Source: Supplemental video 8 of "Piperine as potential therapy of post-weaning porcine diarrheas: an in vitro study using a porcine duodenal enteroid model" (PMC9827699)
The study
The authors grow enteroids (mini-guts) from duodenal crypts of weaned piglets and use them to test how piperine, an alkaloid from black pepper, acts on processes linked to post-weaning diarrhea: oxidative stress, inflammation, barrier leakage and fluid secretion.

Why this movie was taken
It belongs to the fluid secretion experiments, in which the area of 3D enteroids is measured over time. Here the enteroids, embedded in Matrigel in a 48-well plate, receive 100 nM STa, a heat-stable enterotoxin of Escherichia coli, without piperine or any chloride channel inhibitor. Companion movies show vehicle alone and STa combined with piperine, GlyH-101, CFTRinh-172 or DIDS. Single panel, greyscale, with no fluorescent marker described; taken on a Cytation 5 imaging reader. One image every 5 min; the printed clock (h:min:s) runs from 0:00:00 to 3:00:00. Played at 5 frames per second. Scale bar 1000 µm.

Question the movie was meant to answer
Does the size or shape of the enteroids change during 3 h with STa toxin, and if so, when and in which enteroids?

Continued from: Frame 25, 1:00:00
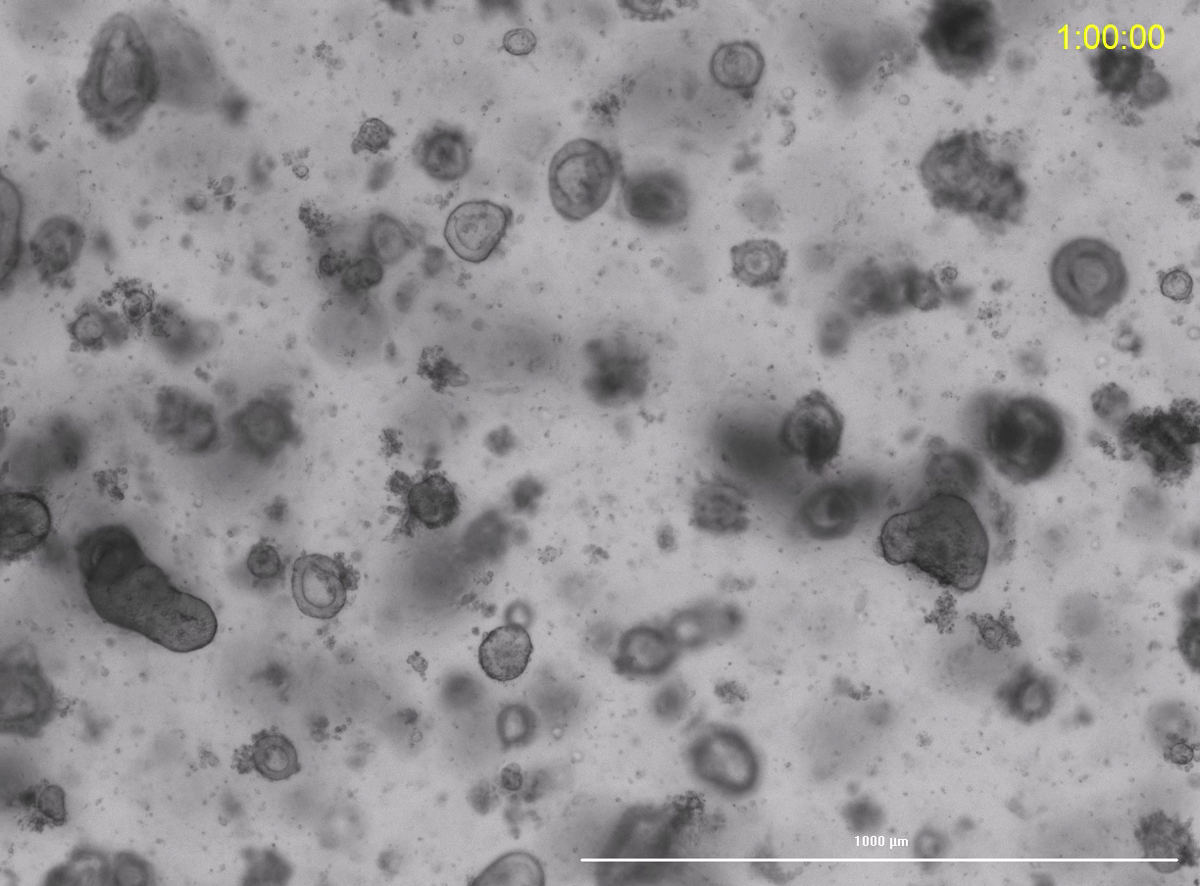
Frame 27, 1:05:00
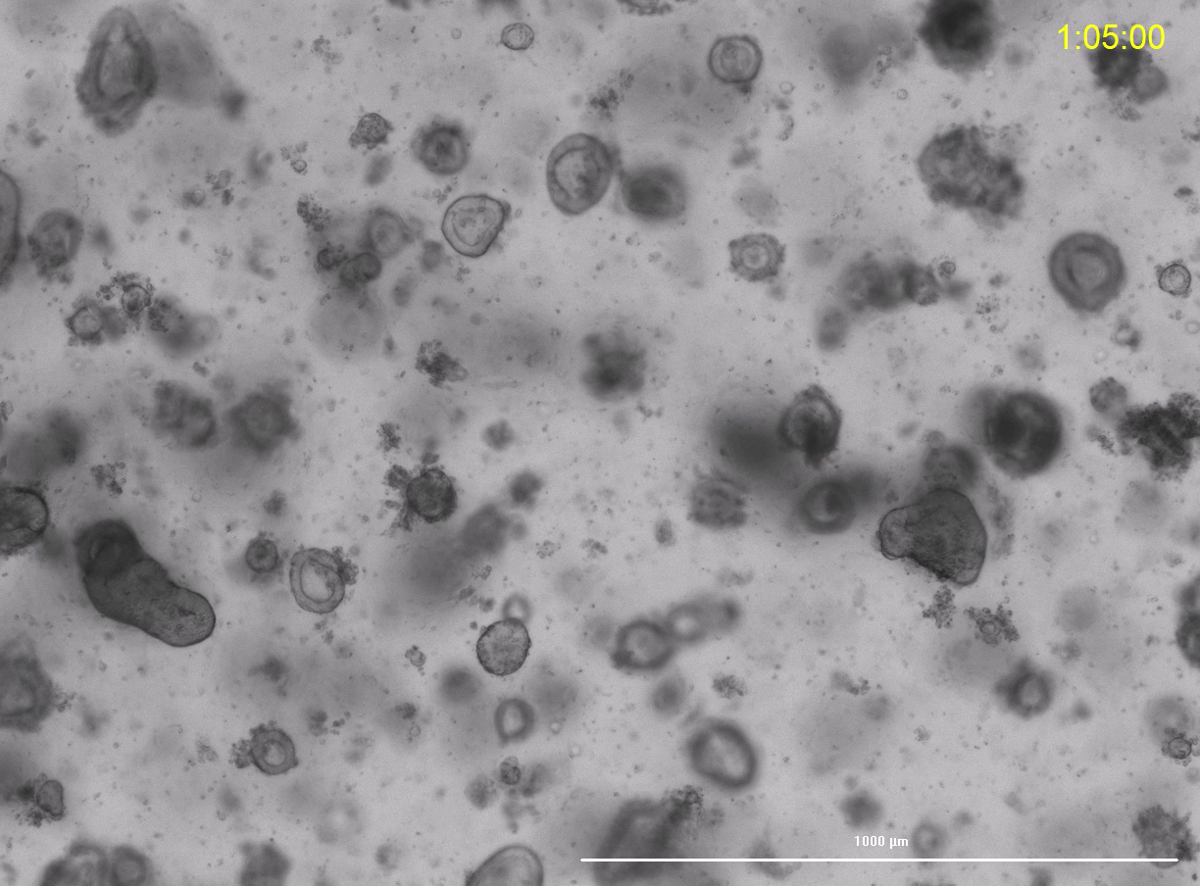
The enteroids change by no more than about a micrometre between 60 and 65 minutes, which fits the slow filling already under way: at this pace, one five-minute step is too short to show swelling. The angular cyst stands near 106 µm and the tall oval near 124 µm, both clearly larger than at the start, and their lumens stay open and pale. The large thick-walled enteroid stays at about 131 µm, the two-lobed enteroid keeps its notch, and all share a stage shift of about 9 µm with the dead clumps.

No enteroid visibly shrinks or collapses. The junctions of the widened cysts therefore still hold most of the secreted fluid, because a sudden leak would let the stretched epithelium fall back. Growth at this rate means secretion exceeds absorption and leakage only modestly; the outlines give the difference, not the size of each flow.

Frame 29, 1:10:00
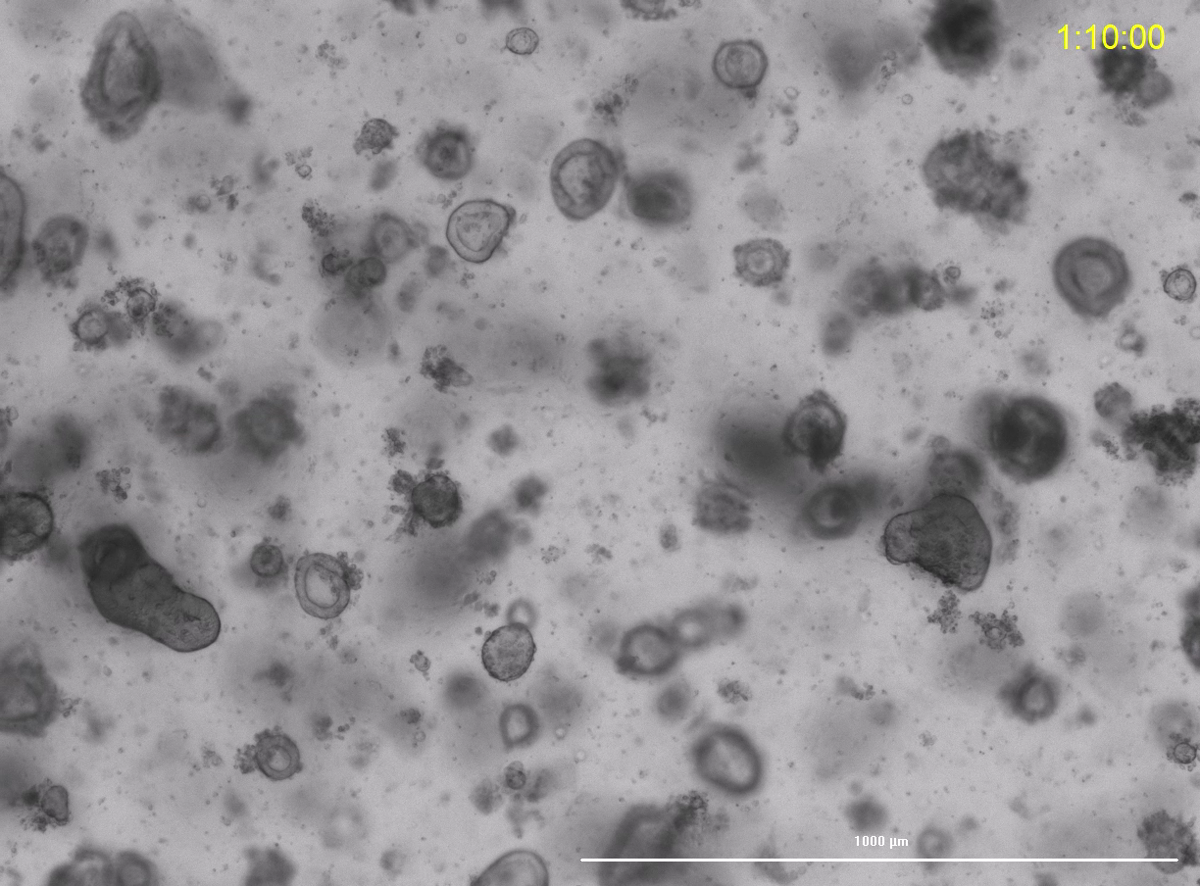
The enteroids continue their slow filling between 65 and 70 minutes, with too little change in one step to see by eye. The angular cyst is near 107 µm and its inner apical line lies closer to the rim than at 50 minutes, so the epithelium is still being spread thinner. The tall oval enteroid is near 124 µm, the large thick-walled one stays about 131 µm, and the two-lobed one keeps its notch. Living enteroids and dead clumps move together by about 12 µm with the stage.

The thick-walled enteroid's lumen keeps an angular, uneven outline although it is open. Strong luminal pressure would be expected to round such a cavity, so pressure there is probably low, although local differences in wall thickness could also keep it angular. A thick, folded epithelium can take up fluid by unfolding, so low pressure does not mean that no fluid has entered.

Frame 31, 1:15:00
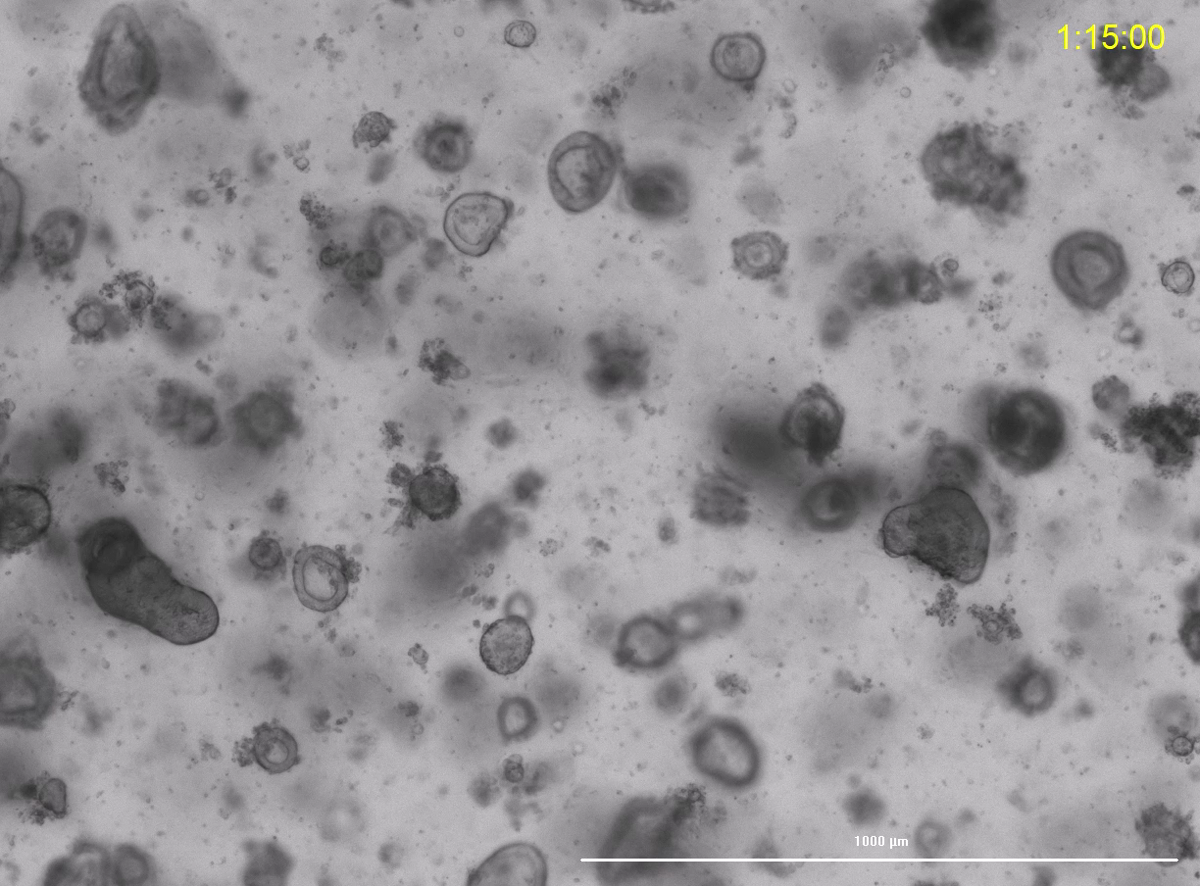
By 75 minutes the swelling of responding enteroids is well established, even though the last five minutes added about a micrometre or less. The angular cyst is about 108 µm wide against 96 µm at 20 minutes: roughly a quarter more projected area and, if it is near-spherical, about 40% more volume. That is a net inflow of about 0.6–0.7 µL per cm² of epithelium per hour, and its wall has thinned to about 17 µm. The tall oval stands near 125 µm, the round clear cyst near 91 µm and the flank-debris cyst near 108 µm. The deeper oval and the second deep enteroid have become open rings.

The granular round cyst is only now starting, near 95 µm, and the thick ragged-coated one is unchanged. Dead clumps keep their size and share a 12 µm stage shift, so the growth is epithelial. Wall thinning with widening fits a filling lumen better than cell growth. The movie has no readout of cGMP or CFTR, so the channel remains an inference.

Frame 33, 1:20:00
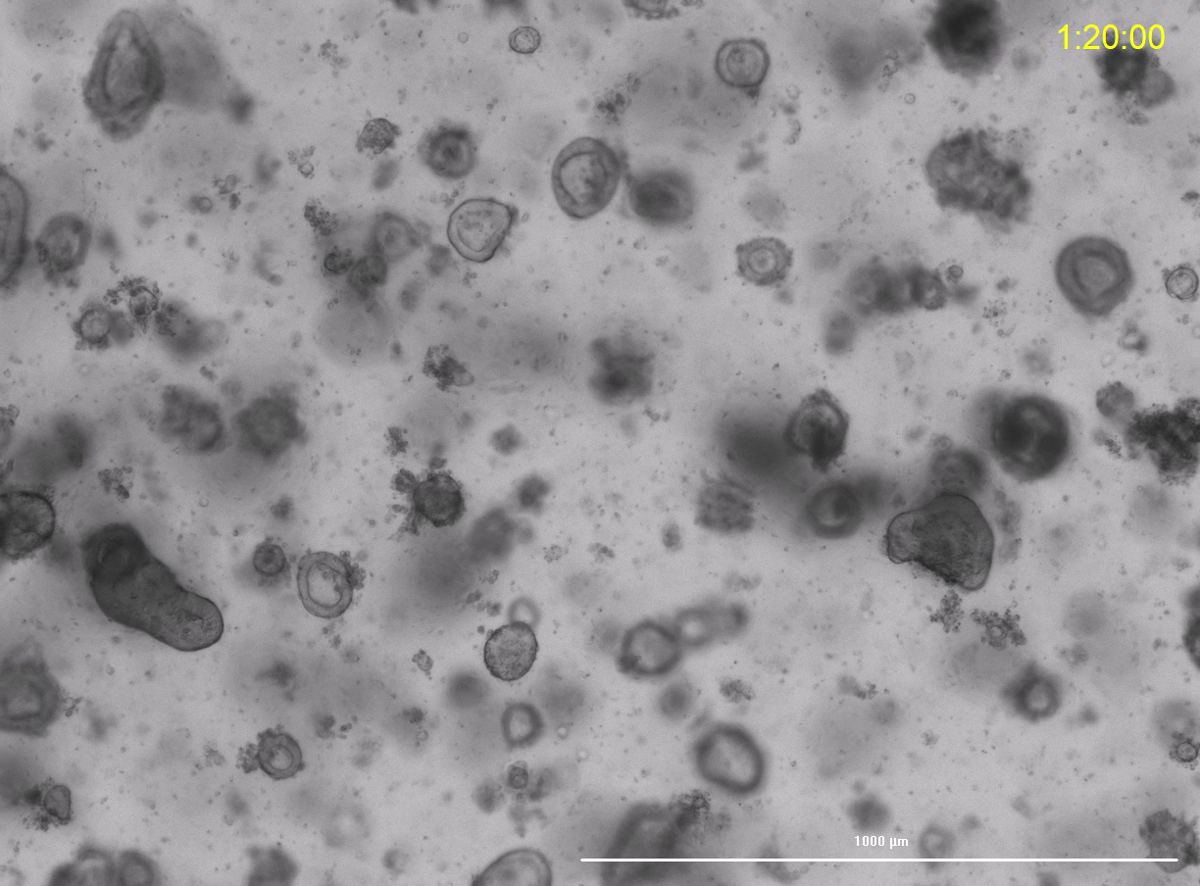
The enteroids keep their newly gained size between 75 and 80 minutes, and the angular cyst edges up to about 109 µm. A step this small is expected from the slow, steady filling and does not mean that secretion has stopped. The tall oval enteroid, near 125 µm, is gaining more slowly than before, while the deep enteroids' lumens still broaden slightly. The two-lobed enteroid keeps its notch, the large thick-walled one stays near 132 µm with its angular lumen, and all share a 12 µm stage shift with the dead clumps.

The slowing of the tall oval could mean that secretion is fading, or that leakage and absorption rise as luminal pressure stretches the wall; the outline cannot tell these apart. The walls stay intact, with no collapse or burst of shed cells, so there is no visible sign of toxic injury. That would be expected, since STa is known to alter ion transport rather than kill cells.

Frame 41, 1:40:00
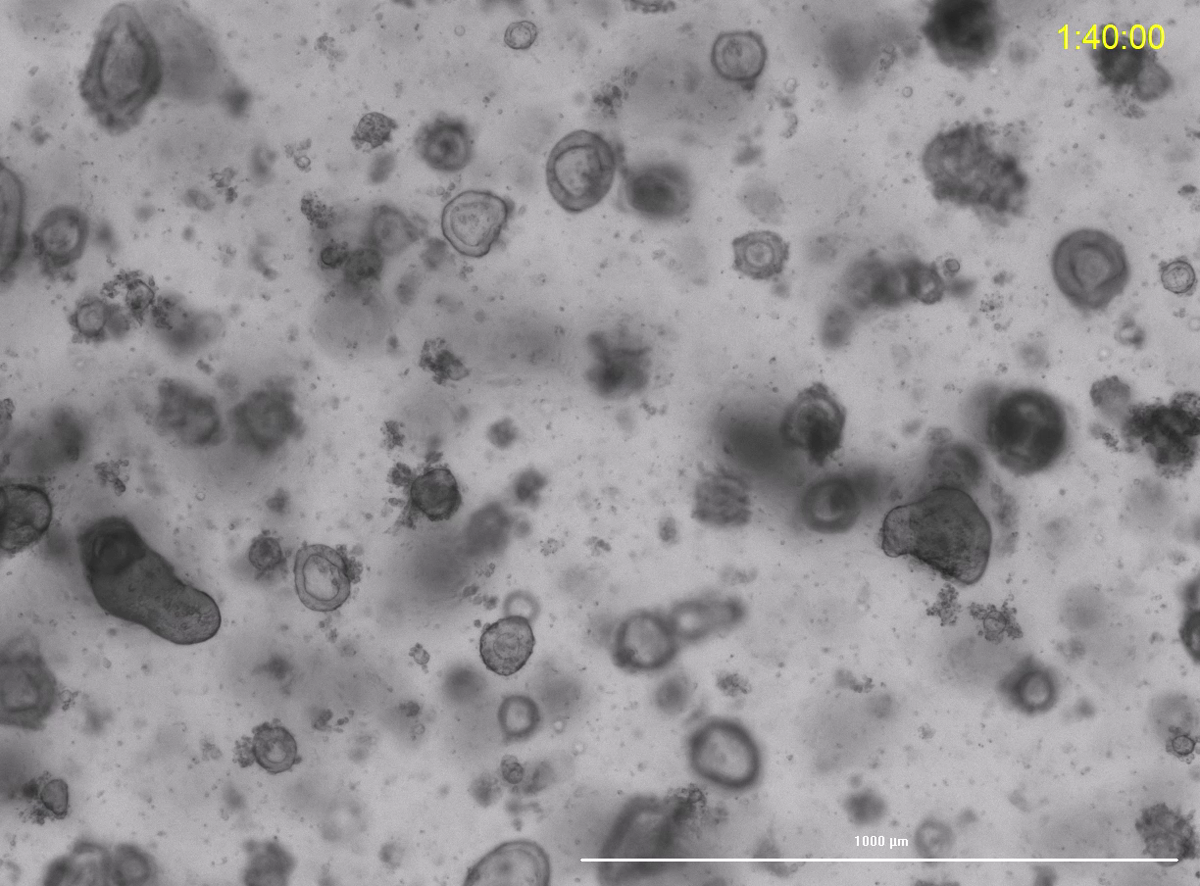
Fluid entry continues from 80 to 100 minutes, and different enteroids are now at different stages. The angular cyst widens from about 109 to 112 µm and the round clear cyst from 91 to 93 µm. The deeper oval enteroid is rounder, its lumen nearing 78 µm, and the second deep enteroid also widens around a paler cavity. In the granular round cyst, now about 96 µm, a faint inner ring appears: its apical surface is separating from its contents, more than an hour after the first responders. The tall oval and flank-debris cysts have nearly levelled off, near 126 and 109 µm.

Such staggered starts fit toxin reaching the lumens at different times, or cells with different guanylyl cyclase C and CFTR levels; both are guesses. Levelling off could reflect fading secretion, or leakage and absorption catching up. The large thick-walled enteroid stays near 132 µm, the two-lobed one keeps its notch, and debris shares the 12 µm stage shift.

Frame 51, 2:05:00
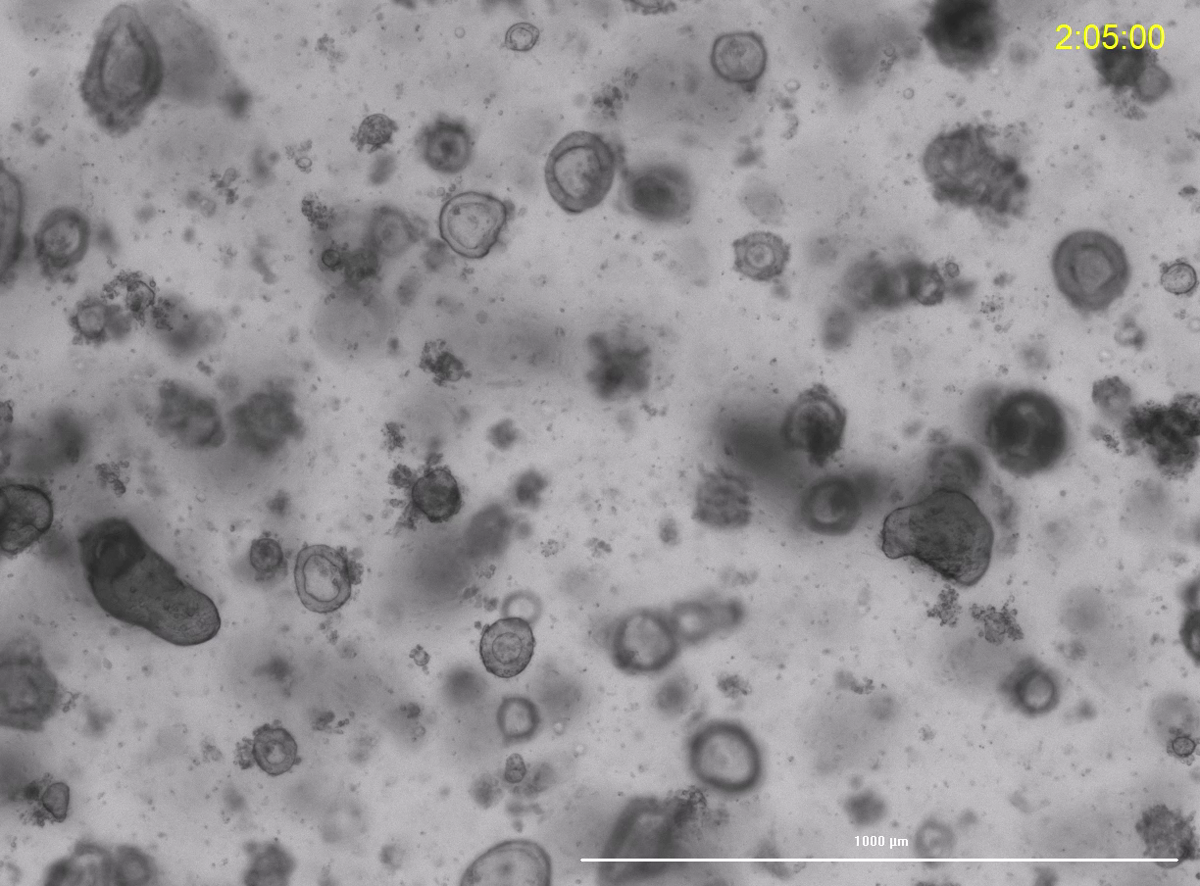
The enteroids pass two hours with STa still taking in fluid, more slowly in the early responders and steadily in the late ones. From 100 to 125 minutes the angular cyst gains only about 1–2 µm, to about 113 µm, and its lumen looks clear with a dark speck of shed material inside. The granular round cyst widens from about 96 to 98–99 µm as its inner ring becomes sharp, and a small isolated cyst, steady near 53 µm for most of the first 90 minutes, now shows a clear lumen. The deeper oval has become nearly round, at about 120 µm.

The dense two-lobed enteroid has gained a few percent in projected area, and the elongated lobed one has a shallower notch than at the start, so moderate filling is not confined to cysts. The tall oval stays near 126 µm and the large thick-walled enteroid near 132 µm. Slowing in the first responders could mean that cGMP signalling is fading or that the stretched epithelium leaks more; outlines cannot separate these.

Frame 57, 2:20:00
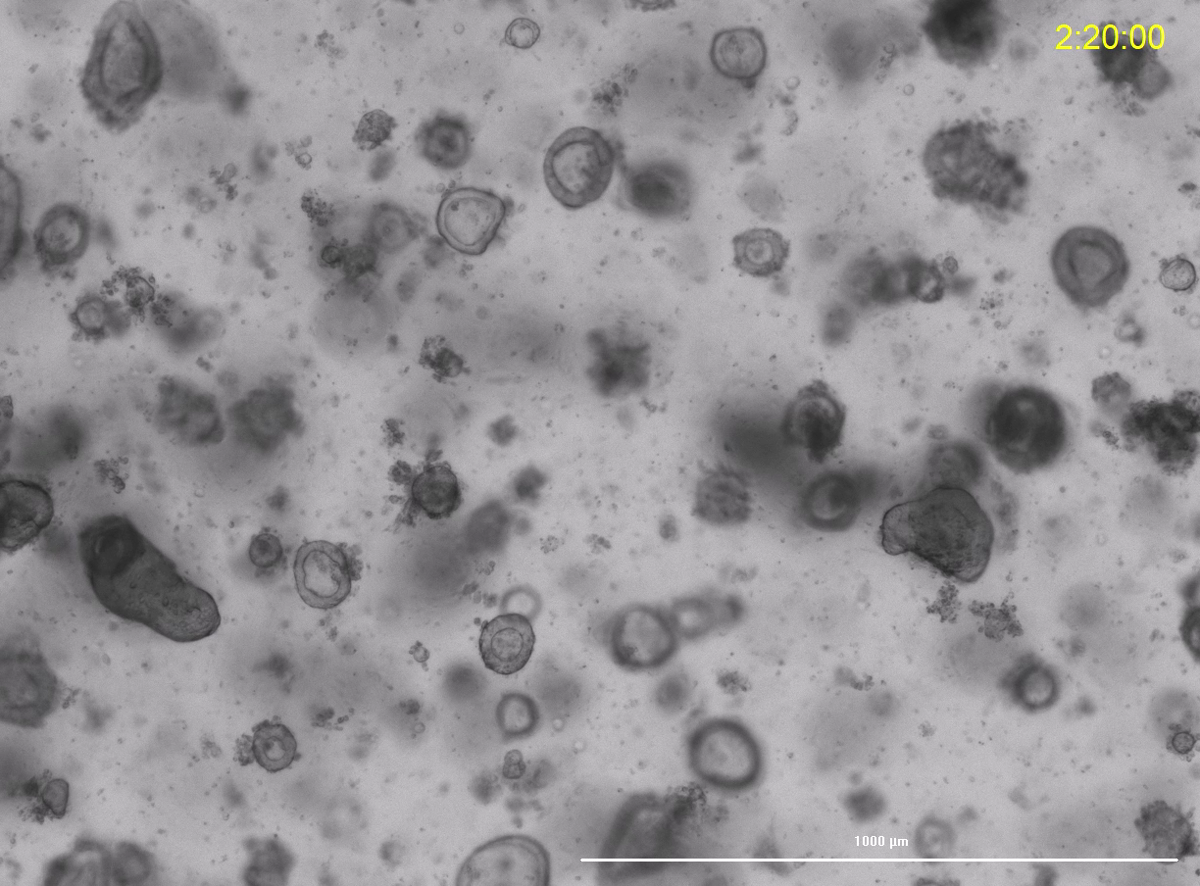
The enteroids continue to fill slowly between 125 and 140 minutes. The angular cyst widens from about 113 to 115 µm, the round clear cyst reaches about 96 µm, the granular round cyst about 100 µm with a distinct inner ring, and the small isolated cyst about 57 µm. The elongated lobed enteroid has a smoother outline with little left of its notch. The tall oval, near 127 µm, and the large thick-walled enteroid, near 132 µm around an angular lumen, have levelled off. Living enteroids and dead clumps move together by only a few micrometres, as stage repositioning would give.

The angular cyst now encloses about 70% more volume than at the start. Its average inflow since 75 minutes is roughly half the earlier rate, so net secretion has slowed without stopping. The flank-debris cyst's inner wall has become wavy although its outline remains wide. Slack folds there would fit a small loss of luminal pressure, though contraction of the cells could give the same look.

